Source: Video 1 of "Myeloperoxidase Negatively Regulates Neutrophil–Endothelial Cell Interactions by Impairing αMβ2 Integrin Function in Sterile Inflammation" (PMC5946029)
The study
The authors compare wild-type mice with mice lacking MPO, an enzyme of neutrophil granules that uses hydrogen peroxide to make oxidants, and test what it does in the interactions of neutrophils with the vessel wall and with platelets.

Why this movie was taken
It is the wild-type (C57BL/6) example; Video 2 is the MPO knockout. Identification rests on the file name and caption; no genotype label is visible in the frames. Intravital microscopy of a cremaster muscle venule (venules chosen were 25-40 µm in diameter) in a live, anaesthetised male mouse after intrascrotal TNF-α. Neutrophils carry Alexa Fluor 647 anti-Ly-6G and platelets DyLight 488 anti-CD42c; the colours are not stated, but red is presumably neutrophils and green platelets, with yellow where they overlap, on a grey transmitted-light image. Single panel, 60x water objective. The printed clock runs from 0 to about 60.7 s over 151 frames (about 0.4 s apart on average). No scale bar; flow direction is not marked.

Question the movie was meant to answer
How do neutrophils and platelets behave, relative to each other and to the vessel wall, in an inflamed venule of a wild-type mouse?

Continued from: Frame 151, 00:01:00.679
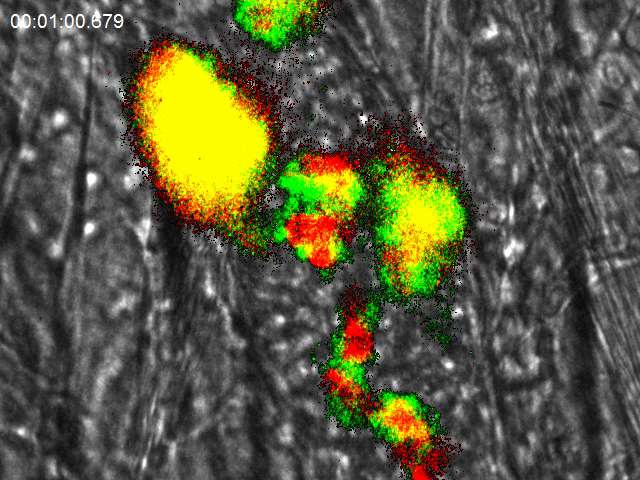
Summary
In this TNF-α-inflamed venule, neutrophils are held on the vessel wall, probably by β2 integrins on endothelial ICAM-1, and offer a surface to which platelets can bind. Ly-6G-positive cells were already in place at 0 s, and none rolled or detached over 60.7 s although the unlabelled blood between them was replaced from frame to frame. Arrest was not absolute. Relative to the fixed muscle, the lowest round neutrophil kept still for about 30 s and then crept about two-fifths of its diameter, the upper small neutrophil's Ly-6G shifted slightly, and the nearly bare one grew a broad lobe toward the saturated body.

Platelets reached neutrophils by slow travel: one platelet-sized body moved at roughly 2 µm per second onto the mixed cluster's upper end (1.6-5.3 s). CD42c stayed on the upper small neutrophil and the mixed cluster throughout. Other contacts flickered: the junction between those two filled by about 20-22 s, opened near 27.5 s and partly re-formed at 32-42 s. Material below the cluster lingered and recurred from about 44.5 s, as tethered platelets might. By 60.7 s several neutrophils carried more CD42c than at the start.

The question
The movie answers partly. Neutrophils adhere firmly for a minute, with slow creeping at most (0, 30, 43.7 and 60.7 s). Most carry platelets on part of their surface, with both persistent and intermittent contacts (0-22 s for the forming junction, 27.5-42.9 s for its opening and closing, 44.5-60.7 s for the recurrent patch). Platelets associate mainly with neutrophils; stable binding to bare endothelium is not evident. Neutrophil rolling and transmigration were not seen. Both markers brighten or dim together in every cell at 8.9, 12, 22.3, 42.9, 43.7, 48, 49.4 and 55.8 s, so changes at those moments are not platelet gain or loss. Saturation limits counting, and the largest body cannot be interpreted. In the authors' knockout movie most Ly-6G-positive cells carry no visible CD42c, apart from one large mixed body, but one venule of each genotype, recorded at different times, cannot show what MPO contributes.

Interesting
1. CD42c increases on the lowest round neutrophil from about 22 s, on the nearly bare one mainly after 44 s, and on the cell at the upper end of the field. Frames of matching brightness show it: relative to Ly-6G, CD42c area rises about four-fold on the first two, but by at most about a quarter on the upper small neutrophil and mixed cluster. Adherent neutrophils may gradually gather platelets, or creeping and turning may bring bound platelets into focus. Confidence is high for the signal, moderate for accumulation. Fast z-stacks with calibrated platelet intensity, with and without P-selectin or Mac-1 blockade, would test this.

2. The lowest round neutrophil creeps toward the elongated one, where CD42c bands separate Ly-6G regions by 43.7-60.7 s, nearly joining them in a chain. Platelets may bridge neighbouring neutrophils, or one cell may be stretching. Confidence is high for the creeping, low for bridging. A membrane dye, nuclear label and 3D imaging would distinguish these.

3. A compact platelet-sized patch repeatedly forms below the cluster without leaving (48.1-54.2 s), perhaps on flexible membrane tethers. Confidence is low, since passing platelets could slow there. Sparse platelet labelling, high-speed imaging and brief flow changes would show whether one platelet swings back.

